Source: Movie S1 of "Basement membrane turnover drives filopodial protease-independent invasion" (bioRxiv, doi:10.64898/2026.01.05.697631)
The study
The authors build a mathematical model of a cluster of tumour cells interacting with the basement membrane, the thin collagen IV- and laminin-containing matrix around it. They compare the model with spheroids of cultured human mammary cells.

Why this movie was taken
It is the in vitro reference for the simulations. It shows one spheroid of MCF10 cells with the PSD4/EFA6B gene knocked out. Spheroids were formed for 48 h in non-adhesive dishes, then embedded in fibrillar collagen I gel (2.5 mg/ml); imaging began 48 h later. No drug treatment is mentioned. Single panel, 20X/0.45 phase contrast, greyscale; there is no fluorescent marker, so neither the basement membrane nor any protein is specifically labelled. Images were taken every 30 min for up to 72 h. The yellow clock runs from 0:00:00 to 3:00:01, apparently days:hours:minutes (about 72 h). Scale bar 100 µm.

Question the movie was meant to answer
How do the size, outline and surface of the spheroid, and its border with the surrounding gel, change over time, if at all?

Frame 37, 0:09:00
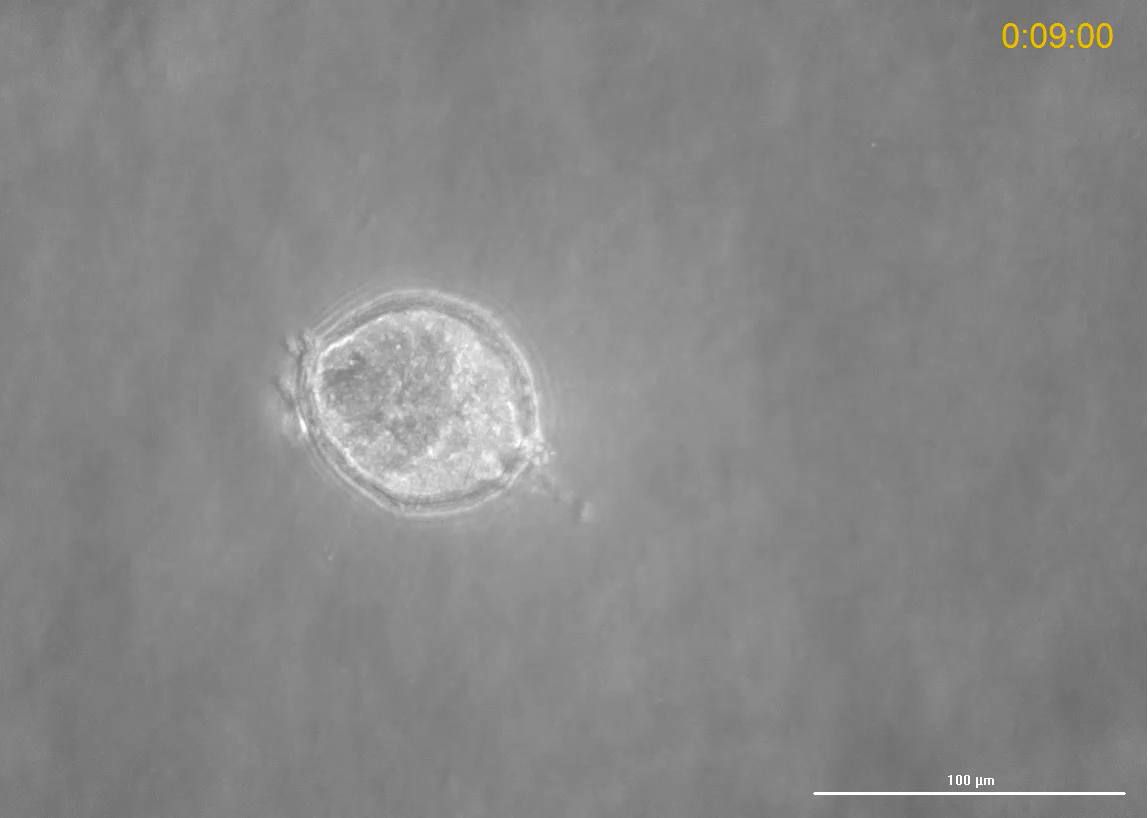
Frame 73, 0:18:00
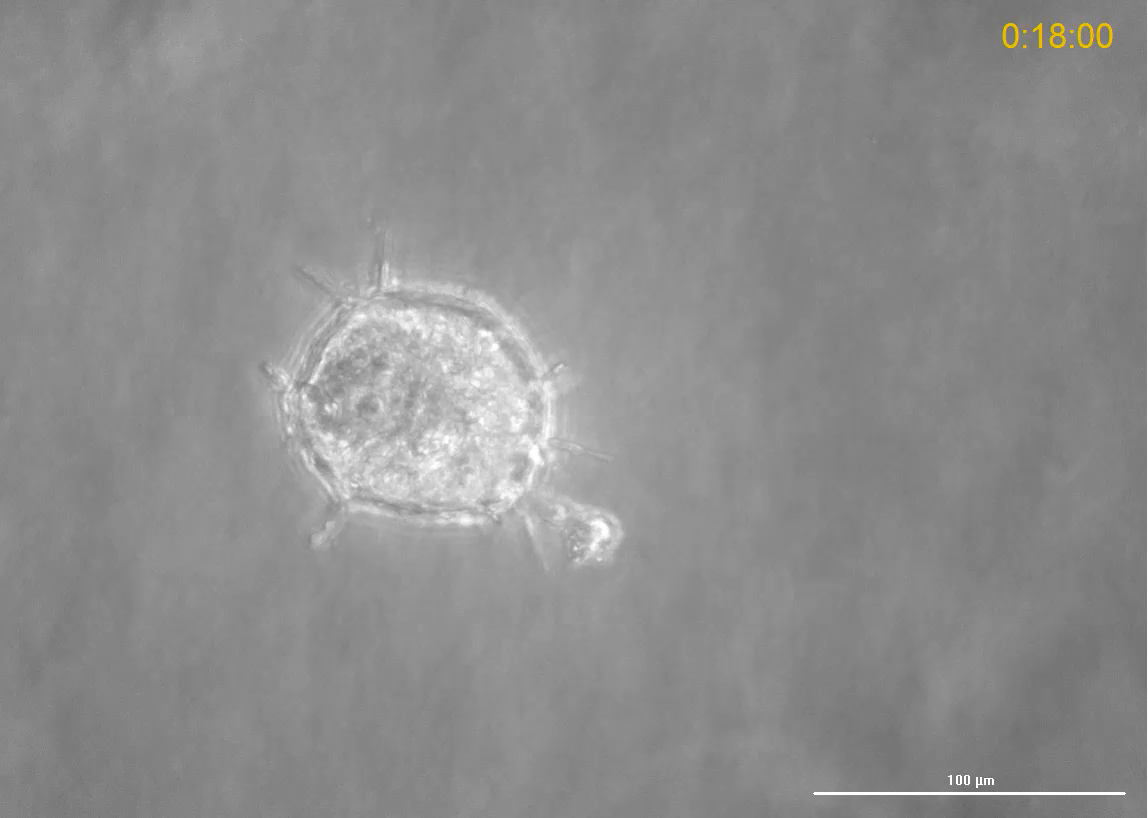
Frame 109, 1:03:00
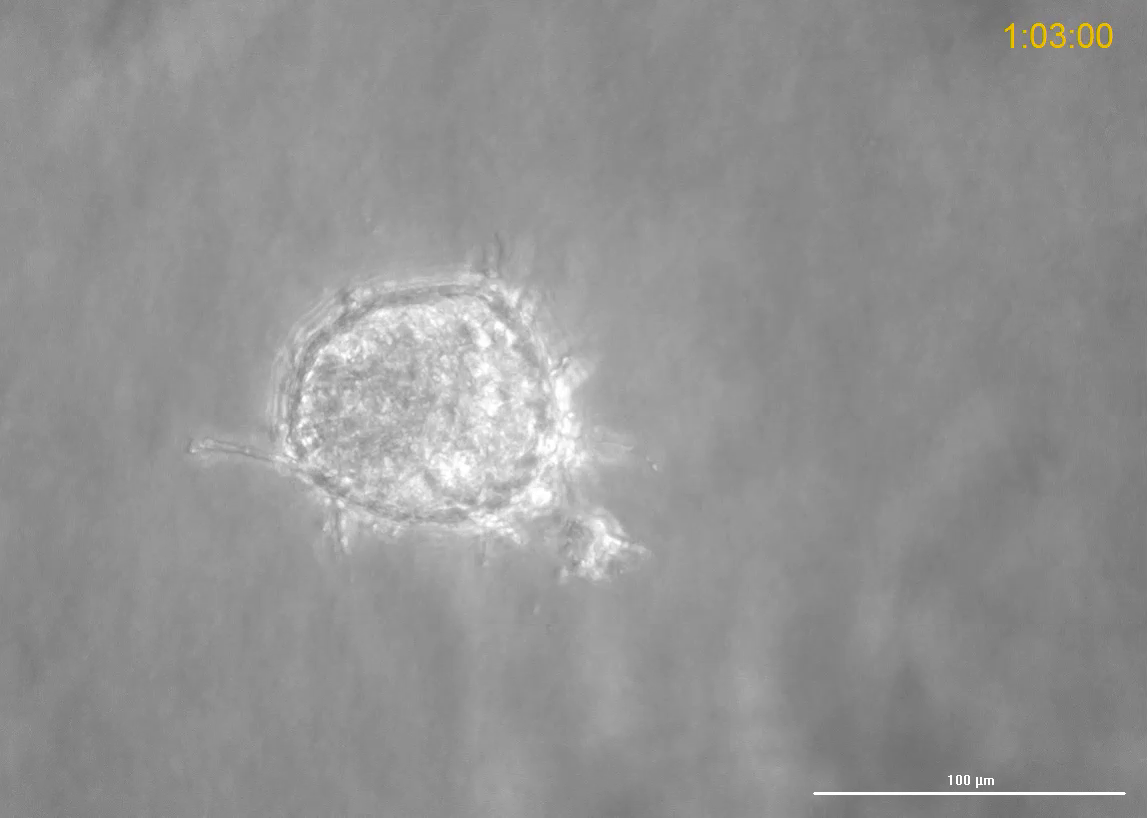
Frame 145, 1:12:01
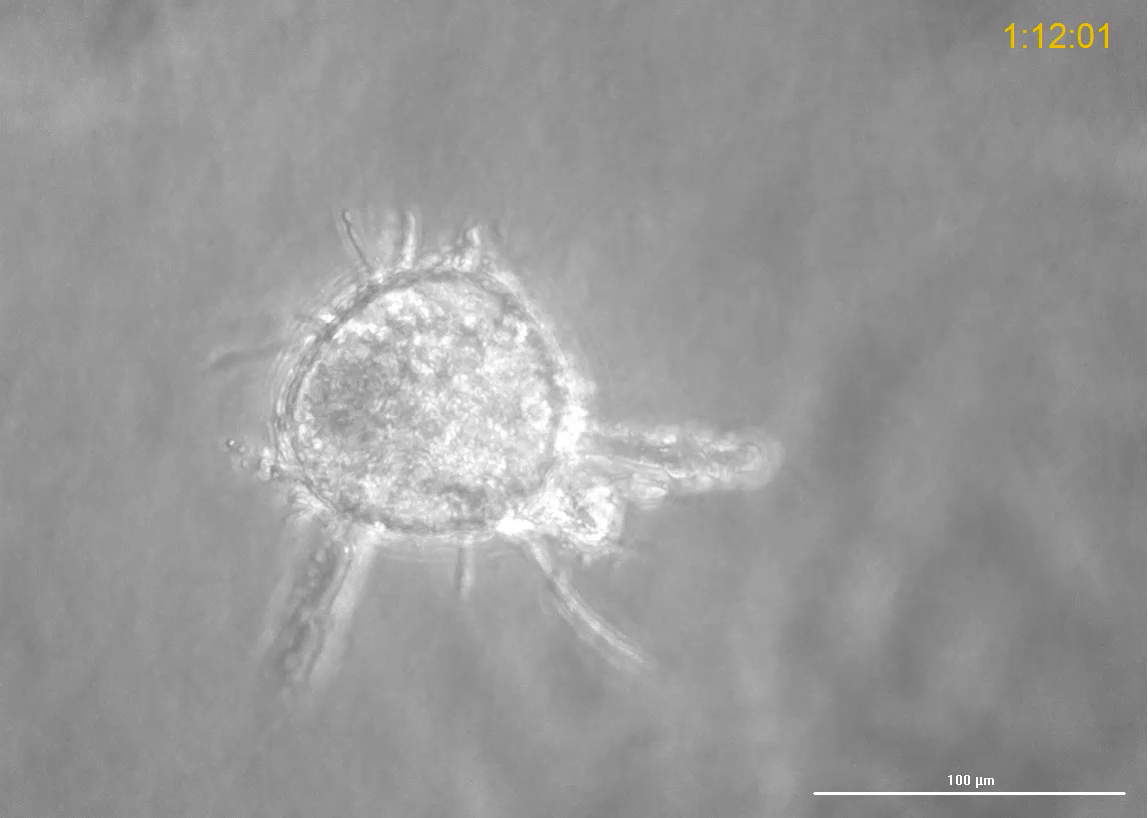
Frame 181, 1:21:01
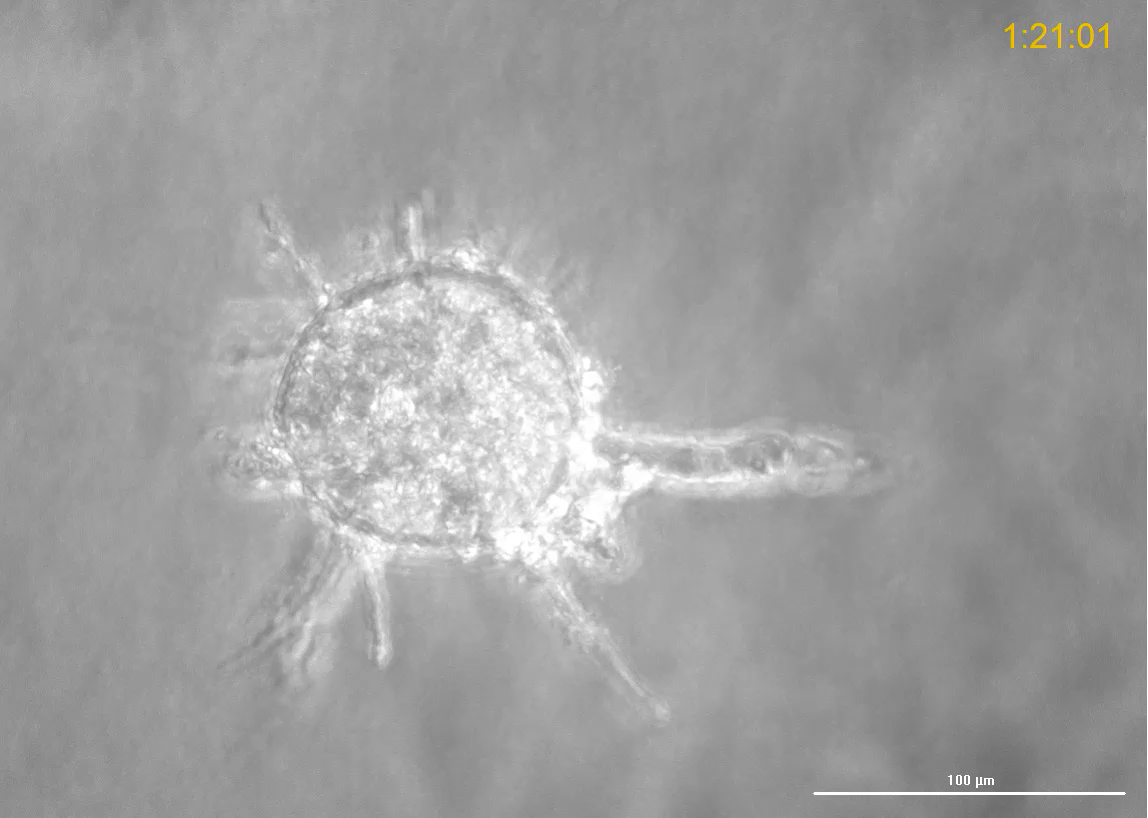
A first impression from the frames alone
A failed protrusion leaves its tip fixed in the collagen, and the successful strand regrows along that line. Seen: the bright bead at the tip of the first probe keeps almost the same place in the gel from about 22.5 to 24.5 h. The process then collapses, leaving tiny dots at that place (26.5-27 h). By 28-30 h a thicker process runs through the same line and becomes the dominant strand. At about 58 h the short lower strand also breaks, leaves its rounded end in the gel, and is re-extended to and past that remnant by about 60-63.5 h. Inference: a failed probe may leave a physical memory, such as adhesive membrane, aligned fibres or a cleaved channel, so that early failures choose later invasion sites. The fixed bead suggests a firm adhesion that outlasts the process holding it. A thin link out of focus would turn both cases into simple thinning and refilling.

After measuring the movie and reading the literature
Retracted probes leave fixed remnants; some lines reused
In one cell cluster, two protrusions that pulled back or seemed to break left tiny bodies fixed in the collagen, and new protrusions reached them within a few hours, but only 3 of 8 failed protrusions were followed closely, and a thin surviving thread could explain the clearest case.

Invading mammary spheroids probe collagen with long processes, most of which pull back. The first reader proposed that a failed probe leaves its tip in the gel and that the winning strand regrows along that line. The tests that would settle this (collagen and membrane labels in 3D, fast imaging, many spheroids) cannot be run on one phase-contrast movie, and the two I could run do not clearly support it.

Seen, after handling paired duplicate frames and stage jitter. The first probe's bead was nearly stationary in frames 89-99 but ran back with its process at 101. One clear dot stayed, at a site empty before the probe came. A broader process later passed it, turned by 8-17 degrees and about 2 µm off the old axis: near the line, not on it. The short lower strand is the better case. Its rounded end stayed within about 2 µm in frames 218-261 while the strand behind it faded; a new process went through it and about 20 µm beyond.

Was the strand broken? Gap texture fell close to background, but a line-averaged ridge stayed above the empty-gel maximum in frames 232-236 and reached the null only at 238; the same test fell within the null for a probe that had truly retracted. Edge halo may explain this, but so may a thin tether. I therefore do not claim a break.

Is it a rule? Of eight retracted lines in one spheroid, three were re-occupied within 5 degrees, two about 10 degrees off, three not. A permutation test over angles was unstable, p from below 0.01 to 0.48. The left probe's dots lasted without a strand being rebuilt.

The simplest account is that the same exit and cell fire again, perhaps helped by collagen already opened or aligned. The paper's model has the basement-membrane half of this: successive filopodia occupy a site whose repair is delayed. The same cell line makes aligned collagen tracks and cleaves collagen. The nearest known result is that matrix densification outlasts retracted protrusions and lasting channels are used; collagen cages guide mammary branches. What is left as new is a gel-fixed remnant reached by regrowth, twice, in one spheroid.

Fig 1b shows the finished strand at 33 h, not its failed precursor; the other movies are simulations. Fixed remnants and two near-line regrowths are confirmed; memory in the gel and guidance by the remnant are untested.

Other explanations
1. Never fully interrupted: a thin or out-of-focus tether refilled. For: residual ridge in the case 2 gap above the empty-gel maximum in frames 232-236 and marginally in case 1; gap of only about 2-3 time points; gradual thinning first. Against: texture near background; at 238 the ridge is within the null; halo from the edges could give the residue. About 0.4 for case 2, 0.2 for case 1.
2. Same exit hole only, no memory in collagen I: radial growth from a fixed base gives nearly the same line. For: case 1 turned by 8-17 degrees, two more probes about 10 degrees off. Against: case 2 runs through its remnant. Not separable from the committed account, of which it is a part (about 0.35 of the 0.55).
3. Chance in a crowded field: later ring occupancy base rate 0.32-0.67; likely explains part of the apparent reuse. About 0.2 for the 3 of 8; lower for case 2.
4. Pre-existing gel speck: rejected for the clear dot.
5. Drift or duplicated frames: corrected.
6. Apoptotic fragment or separate cell as the case 2 remnant: possible, no nuclear label.

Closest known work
Nearest: PMC6175826 (opened): protrusions extend and retract in plastic gels, matrix densification persists where they formerly extended, and cells migrate through lasting channels. Same: failed protrusions leave a physical trace later used. Differs: single cells, IPN hydrogel, no tip remnant. Left as new: only a gel-fixed remnant reached by regrowth, 2 events in one spheroid.
PMC8115695 (opened): mammary branches move back and forth and make a collagen cage that remains without cells and guides elongation. Differs: thick branches, no severed tip.
PMC8044243 (opened): same EFA6B-KO cells, aligned collagen tracks and cleaved collagen. Differs: no retraction and reuse.
PMC10605924 (opened): 30-100 µm protrusions from spheroids extend and retract, grip collagen, and are followed by new extensions. Differs: passages read do not describe remnants or line reuse.
PMC6863948 (opened): regressed vessel sleeves not reused; a counterexample.
PMC11473597, PMC7617726 (openings only): migrasomes on retraction fibres; similar to the dot, identity untested.
PMC9498339 (opening only): basement-membrane perforations expand over time in similar spheroids.

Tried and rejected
Went against the reading: bead runs back with its process at frame 101; case 1 axis turned 8-17 degrees; permutation test p <0.01 to 0.48; 5 of 8 lines not reused within 5 degrees; residual ridge in the gaps, so no proven break; left probe's dots not followed by a strand. Rejected artefacts: pre-existing speck, drift and duplicate frames. Limits: lines were hand-drawn and neighbours crowd the rotations; the axis fit and the rotated-line test disagree about how exact case 1 is. First ring analysis ran out of memory, redone. Whole-line kymograph minimum did not isolate the gap, replaced by a fixed gap box.

